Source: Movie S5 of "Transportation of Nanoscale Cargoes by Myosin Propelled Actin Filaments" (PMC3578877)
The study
The authors use the in vitro motility assay, in which a glass surface is coated with heavy meromyosin (HMM, a motor fragment of rabbit muscle myosin II) and actin filaments are added with ATP. They test how cargoes of different size, number and mode of attachment to the filament affect motor function. No cells are filmed.

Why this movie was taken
It covers the largest cargo type. Biotinylated liposomes (average diameter about 100 nm), filled with the green dye calcein, were linked through streptavidin to biotinylated rabbit actin filaments lying on HMM, then ATP-containing solution was added. Single greyscale panel, FITC filter set: the signal is calcein in liposomes; actin filaments are labelled with another dye and are not meant to be seen in this channel, so a spot alone does not show whether a filament is attached. 5 frames per second, real time; field 85 × 85 µm. The caption gives A80 assay solution, the methods AMc130 (with methylcellulose), so the solution is unsure.

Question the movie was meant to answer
How do liposomes behave on the HMM surface when ATP is present, and do they differ from one another?

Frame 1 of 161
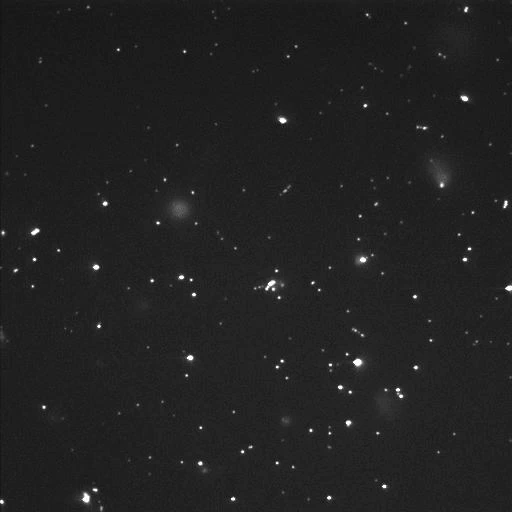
In this motor system stripped to its parts, HMM heads fixed to glass bind actin, release phosphate and swing, then detach when they bind new ATP. Many such heads working in turn push a filament along, typically at several micrometres per second in unloaded assays. Here, streptavidin joins biotinylated filaments to biotinylated liposomes, so a moving filament should tow its vesicle. A liposome about 100 nm across is many times wider than the filament. Its viscous drag should be small against the motor force, but its bulk, or streptavidin and biotin along the actin, could obstruct heads, and a vesicle could also stick to the surface. The test is which liposomes travel once ATP is present.

The liposomes are a mixed population, with calcein in sharp spots ranging from barely detectable to very bright. Dim spots are probably single vesicles, and the brightest are probably large or clustered ones, since vesicles this small cannot be sized optically. Some spots line up in short rows about 2 µm long, as expected if several liposomes decorate one unseen filament, though chance or clumping is possible. Most vesicles lie in the surface plane, whereas the diffuse glows are probably liposomes or aggregates out of focus in solution. One frame cannot separate transported, stuck and diffusing liposomes.

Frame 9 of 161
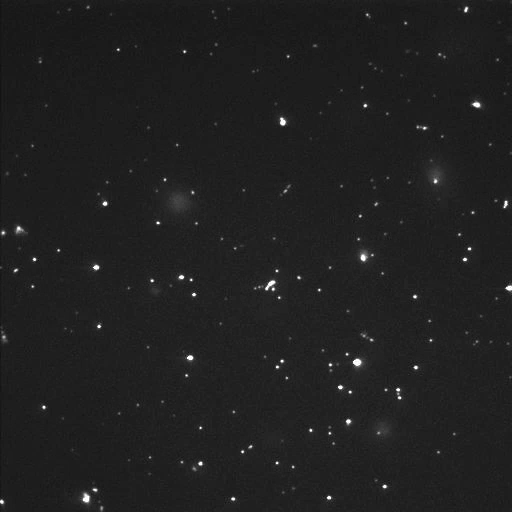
Myosin heads appear to be hauling some liposomes while nearly nine in ten stay put, so the cargo population has already split within 1.6 s. A small vesicle to the right of the central cluster travels about 2.5 µm toward it in a steady course, roughly 1.5 µm/s, and a bright pair at the left edge covers a similar distance as its axis turns. A few dimmer vesicles glide faster, up to about 2.5 µm/s. A very bright liposome or cluster near the upper right barely moves at first, then covers about 2 µm in a persistent direction. Such size does not prevent transport. One short row also advances almost 2 µm while keeping its spacing, which strengthens the idea of several liposomes on one filament.

Other rows and most single spots do not move. They are probably bound directly to glass or HMM, or sit on filaments held by inactive heads that ATP cannot release, a known fraction of HMM preparations [PMC6494787]. A third group turns or wobbles in place, as if tethered at one point. The diffuse glows shift irregularly, fitting thermal motion in solution. Directed, individual paths among stationary neighbours argue against flow or stage drift, though the filaments remain unseen.

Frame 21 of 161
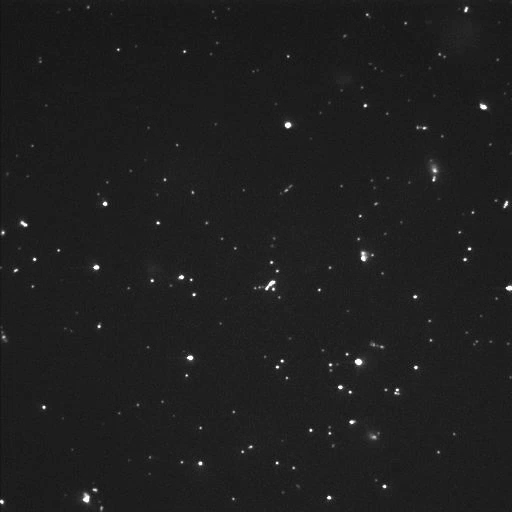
Myosin heads keep transport going over these 2.4 s, and the small vesicles move more smoothly than the bright cargo. The vesicle that was approaching the central cluster continues along the same gentle curve, about 5 µm at roughly 2 µm/s, passing just beside the cluster. Several dimmer vesicles do likewise: one near the top of the field covers about 5 µm and another toward the upper right almost 6 µm, at 2–2.5 µm/s. Such smooth curves are what a gliding filament's tip would trace as heads capture it. The moving row advances another 2 µm at about 0.9 µm/s, changing angle but staying together, as expected if its leading end is bending the track of a shared filament.

The very bright upper-right cargo covers only about 1.2 µm. Another bright cluster above centre stays put, then shifts nearly 1 µm late in the interval. Surface contacts or blocked heads probably slow such cargo more than viscous drag does.

Most spots remain fixed, and a bright cluster right of centre only rearranges in place. Some diffuse glows fade while others sharpen, consistent with liposomes diffusing into and out of the surface plane.

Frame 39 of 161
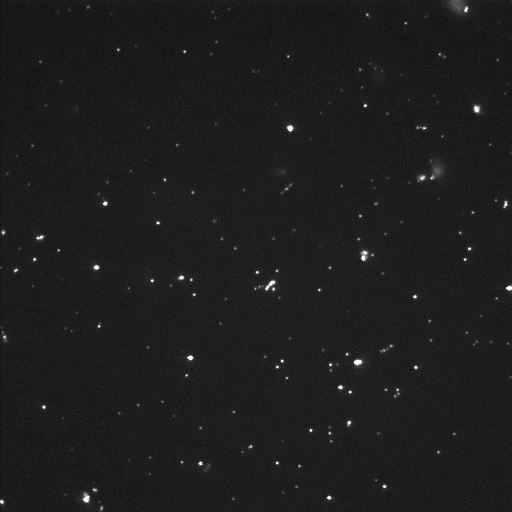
Transport continues over these 3.6 s, but the larger cargoes move less regularly than smaller ones. A bright liposome pair at the left edge travels about 3.6 µm, near 1 µm/s, and its axis swings as it goes, as if riding a bending filament. A dim vesicle near the top turns and covers about 6 µm. The small vesicle beside the central cluster covers nearly 3 µm, then stops dead for the last second or so, probably because its filament or the vesicle itself has caught on the surface.

The very bright upper-right cargo instead goes about 1 µm one way, doubles back, then heads off sideways, so its persistent course in the earlier note did not last. HMM does not back a filament up, so probably the filament buckles around a snag, or several filaments pull on one cluster. The bright cargo above centre jumps about 0.7 µm, then stalls. The moving row slows to about 0.5 µm/s while its angle swings.

Next to a cluster whose blurred part swings about a fixed sharp spot, another aggregate arrives and moves in and out of focus, suggesting diffusion or loose tethering rather than motor transport. Most spots remain stuck.

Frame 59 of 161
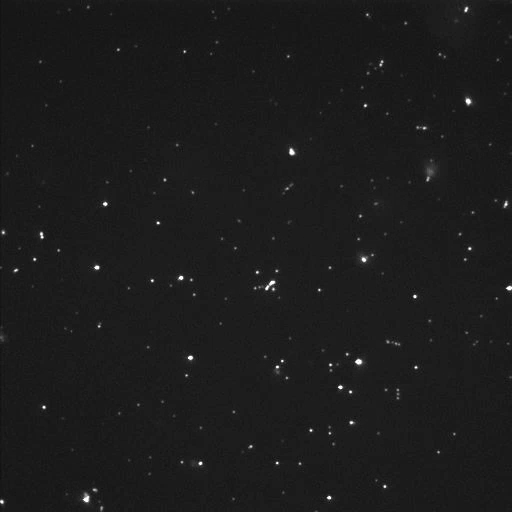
Myosin heads restart cargo that had looked trapped, so stalling here can be temporary. The bright cluster above centre creeps at first, then travels about 4 µm over the 4 s in bursts separated by a near-stop. This stop-and-go fits obstacles that intermittently hold the filament until other heads pull it free, better than viscous drag, which would slow it evenly.

The bright pair at the left loops back almost to its start with its axis swinging round. The upper-right cluster moves one way, sidesteps, pauses and returns about 2 µm. The moving row shows how a reversal can happen: its leading liposome stays within about 1 µm while the rest swings through some 140° around it. In other gliding assays, a surface defect or inactive motor can pin a filament's end, and the motors then bend and rotate the rest [PMC12056559], so this filament is probably pinned near its front.

Other stops last. The small vesicle beside the central cluster does not move, and the dim vesicle near the top halts beside a stationary row.

The aggregate that had joined the swinging cluster disappears, favouring loose diffusion. Another in the upper right sharpens into distinct spots, probably on reaching the surface. Most other liposomes stay immobile.

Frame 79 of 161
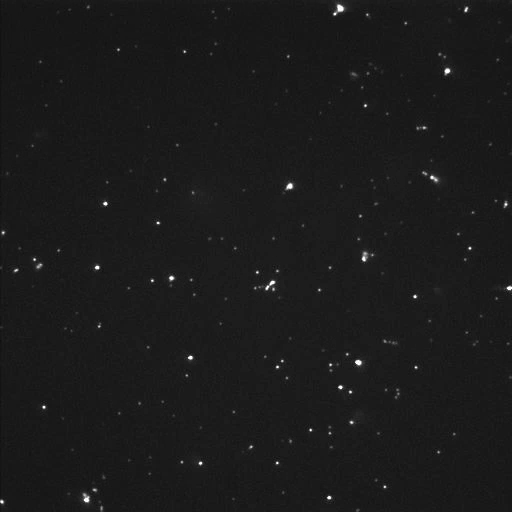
HMM heads now haul the largest cargoes about as fast as the small vesicles, so large size does not impose low speed, as the earlier notes might suggest. The very bright upper-right cluster, which had kept doubling back, runs about 6 µm in a smooth curve at about 2 µm/s, peaking near 2.7, then halts beside stationary spots. The cluster above centre travels almost 6 µm, speeding up to about 2.6 µm/s before slowing as it runs onto a stationary row and partly covers it. A third bright cluster, with a smaller companion, enters at the top edge just before the end. Intermittent snags explain these changes better than steady drag.

The moving row, though far dimmer, barely advances 0.5 µm, so its filament still seems pinned. A bright liposome left of the central cluster sits still for most of the interval, then moves about 1.6 µm, so some "stuck" cargo is only waiting, probably for a blocked filament to free itself. The pair at the left edge also creeps, then covers about 3 µm in a second.

In the upper-right aggregate, one end stays nearly fixed while the brighter end swings round, suggesting a single tether. A nearby bright pair blurs and wanders away, probably detached from the surface.

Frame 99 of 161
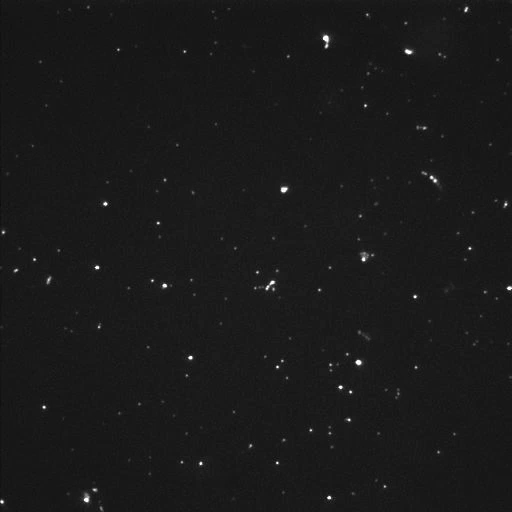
HMM heads free one of the big cargoes but not the other, so a halt beside stationary spots can be a pause or something more lasting. The very bright upper-right cluster restarts, hesitates, then turns past those spots at up to about 3 µm/s, covering at least 7 µm in 4 s. The cluster above the central group instead stays on the stationary row it ran onto and creeps only about 1 µm, gradually hiding that row's liposomes; it is probably caught there, by crossed filaments or by streptavidin linking the cargoes. The similarly bright cluster near the top edge travels about 5.6 µm with its smaller companion ahead of it, the link turning by some 60° but holding. Cargo brightness alone therefore does not predict speed.

The dim row creeps for the first 1.6 s, then glides about 3.6 µm at 1.5 µm/s, keeping its spacing as it tilts, so its filament has probably come free. The left-hand pair and the liposome left of centre move mainly late in the interval, again consistent with intermittent release.

The chain tethered at one end swings back and forth and curves, probably liposomes on a flexible filament moved by thermal motion rather than motors. Most other spots remain immobile.

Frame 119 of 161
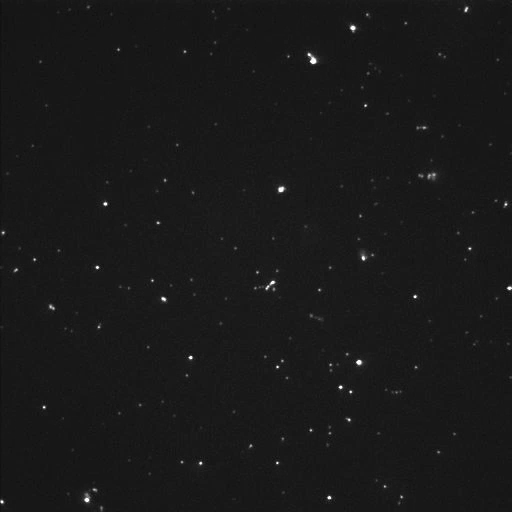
HMM heads now give long, nearly uninterrupted runs, and the same cargo goes much faster than before, so its load is not what held it back. The dim row, which once crept at about 0.5 µm/s, glides roughly 8.5 µm at a steady 2 µm/s. With its liposomes apparently unchanged, the gain probably comes from its filament losing a snag. The very bright upper-right cluster curves through about 10 µm at 2.5–3.5 µm/s, slowing only at the end. A small vesicle near the lower edge glides almost 8 µm at 2 µm/s, converging on a brighter one that has just entered there. The bright cluster with a companion averages just over 1 µm/s. The companion leads at first, then swings through about 150° to the flank as the pair changes course, suggesting a flexible link, or the whole aggregate rolling.

The left-hand pair creeps, then covers about 2 µm in under a second, and the liposome left of centre also speeds up late. Yet the cluster above the central group, still on the stationary row, shifts only about 0.6 µm.

The tethered chain straightens, then bunches, and a bent dim row at lower right straightens and turns about its middle liposome, so both are probably flexible and partly held. Most other liposomes remain immobile.

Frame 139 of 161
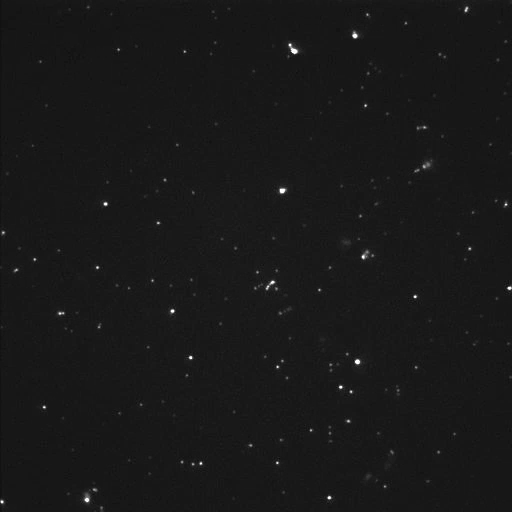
HMM heads carry two cargoes through an encounter without a jam. Near the lower edge, the small vesicle and the brighter one meet, overlap for about 2 s while both keep moving, then part, the brighter at 2–3 µm/s and the dimmer at about 1.7 µm/s in another direction. Their filaments probably crossed or ran side by side without lasting linkage. Elsewhere the fastest run ends: the very bright upper-right cluster, which had just covered 10 µm, hovers and shifts back and forth for over 3 s, then sets off about 1 µm in a new direction. Its long run was therefore just one phase of stop-and-go. The cluster with a companion covers about 2.5 µm in 1.4 s, then slows sharply while the companion swings around it. In contrast, the dim row glides about 5.2 µm steadily at 1.3 µm/s, tilting as it goes, so its filament still seems free of snags. The liposome left of centre creeps 2.5 µm more evenly than before, and the left-hand pair moves nearly 2 µm, mostly late. The cluster above centre is almost stalled.

The tethered chain blurs, resharpens and tilts, yet its held end also drifts nearly 1 µm, so the tether is not fully rigid. The lower-right row swings on about its middle for roughly a second, then holds straight. Diffuse aggregates appear nearby, probably diffusing in solution. Most liposomes remain immobile.

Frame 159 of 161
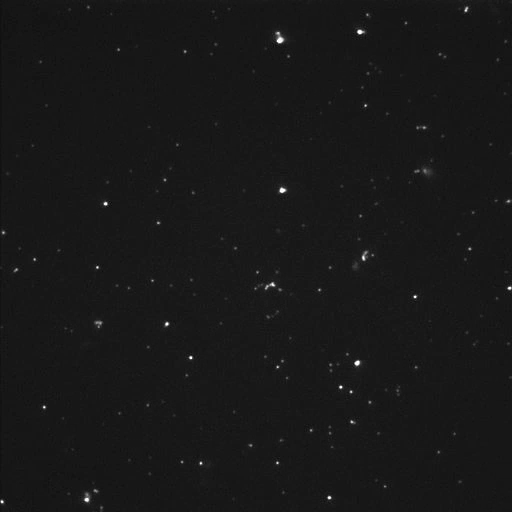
HMM heads keep pulling, but the fast runs pass to different cargoes. The longest is the brighter liposome from the lower edge, which glides on almost straight for about 9 µm at 2.3 µm/s, while the dimmer one it met continues about 5.5 µm its own way. The left-hand pair, long a creeper and jumper, now travels about 6.5 µm, near 2 µm/s apart from brief slowings. It ends overlapping a stationary spot and looks blurred, but its total calcein signal has not fallen, so fast motion within the exposure explains this better than lifting off the surface. The dim row slows from 1.3 to about 0.5 µm/s without obviously changing cargo, so my earlier reading of a snag-free filament held only for a while.

The very bright upper-right cluster jogs about a micrometre out and back, then stalls. The one with a companion advances nearly 3 µm unevenly, while the liposome left of centre creeps about 2.3 µm. The cluster above the central group stays put. With these rankings reshuffled again, changing filament–surface contacts probably set speed more than cargo size.

The tethered chain's free end sharpens and blurs around its held end. A diffuse aggregate wanders away from, then beside, the cluster right of centre, fitting diffusion. Most liposomes remain immobile, so transported, stuck, tethered and diffusing cargoes coexist with ATP.

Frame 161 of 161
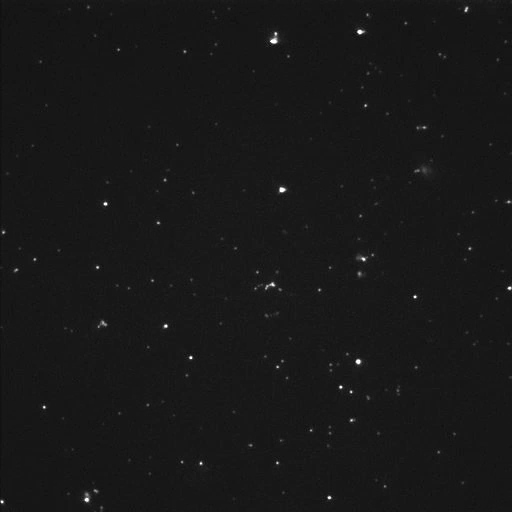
HMM heads are still pulling at the end, even within these last 0.4 s, but only on a minority of liposomes. The left-hand pair slides on past the stationary spots it had overlapped, so touching immobile cargo does not always stop a filament. The straight glider at lower right covers almost 1 µm more. The bright cluster with a companion covers about 1 µm at roughly 2.5 µm/s, faster than its recent uneven advance. Its companion falls slightly behind, as a flexibly linked partner would. The liposome left of centre creeps only about 0.4 µm, while the cluster above centre and the very bright upper-right one stay put. The dim row hardly advances and mainly tilts, probably a filament still partly held.

Beside the fixed cluster right of centre, the diffuse aggregate shifts about 1.5 µm and that cluster's blurred part swings round, more like thermal motion than transport. Most other liposomes remain immobile.

Liposomes thus behave heterogeneously with ATP present. Large ones can be hauled quickly, and local attachment to the surface is probably the main limit, though unseen filaments leave uncertain whether immobile spots are bound to actin at all.

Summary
HMM heads on the glass cycle through binding, stroke and ATP-driven release, and together push actin filaments that should tow their streptavidin-linked liposomes. The filaments are unseen, so motor transport is inferred from individual, directed paths among stationary neighbours. Within 1.6 s, some liposomes travel while most stay put. Small, dim vesicles give smooth runs at about 2–2.5 µm/s from the start, but two of them stop by about 9 s and never restart. Until about 12 s, the brightest upper-right cluster mostly doubles back, and the dim row creeps and swings about its front until about 17 s. Between 12 and 24 s that cluster makes long runs, reaching about 3 µm/s. The cluster above centre runs until about 16 s, onto a stationary row, and stays there. The dim row speeds up to about 2 µm/s by 24 s. Afterwards the roles change: the upper-right cluster hovers, the row slows, the left-hand pair runs about 6.5 µm (28–32 s), and a liposome from the lower edge, after meeting and leaving another, glides nearly straight for 9 µm in the same 4 s. Other liposomes swing around held points, one of which itself creeps about 5 µm over the movie, or drift in and out of focus. This shifting stop-and-go suggests intermittent surface contacts rather than steady viscous load, although the contacts themselves are not visible.

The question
Liposomes differ clearly from one another when ATP is present. A minority are transported, about four fifths remain immobile, some swing as if tethered, and a few diffuse. The movie answers the behavioural question clearly. Frames 1, 79 and 139 show the upper-right cluster, the dim row and the left-hand pair changing place while most spots stay where they were. Large, bright cargo can move at 2–3 µm/s (frames 59–119), as fast as small vesicles, so size alone does not stop transport, though the bright cargoes stop and turn more often. Why they differ is answered only partly: without an actin channel, immobile spots may lack filaments, and without unloaded filaments or a no-ATP control, slowing by cargo cannot be measured. Calcein in stationary spots also fades by about 40%, probably by bleaching, so brightness is a poor guide to size late on.

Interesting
1. The brightest clusters reverse and hover, yet also make some of the fastest runs. Several filaments may share one cluster, sometimes pulling in opposition and sometimes together; a single snagged, buckling filament could do the same. I am moderately sure of the behaviour and unsure of the cause. Two-colour imaging of actin and calcein, with varied biotin density, would test it.

2. Some stops are temporary and others last. The liposome left of centre stays fixed for about 14 s, then travels several micrometres by frame 161, whereas the small vesicle beside the central cluster runs about 10 µm, stops at about 6.5 s and stays put. Inactive heads or surface adhesion may hold cargo with different strengths. I am sure of both behaviours. In unloaded assays, removing or blocking ATP-insensitive heads raises the fraction of moving filaments [PMC6494787]; here it should shorten pauses if such heads are the cause.

3. Cargoes can collide with different outcomes. The cluster above centre runs onto a stationary row and stays, the left-hand pair passes over stationary spots, and the two lower-edge cargoes overlap for 2 s and part. Crossed filaments or free streptavidin and biotin sites may decide whether they stick. I am sure of the outcomes and unsure of the cause. Labelled actin, and blocking unoccupied biotin sites, would test it.

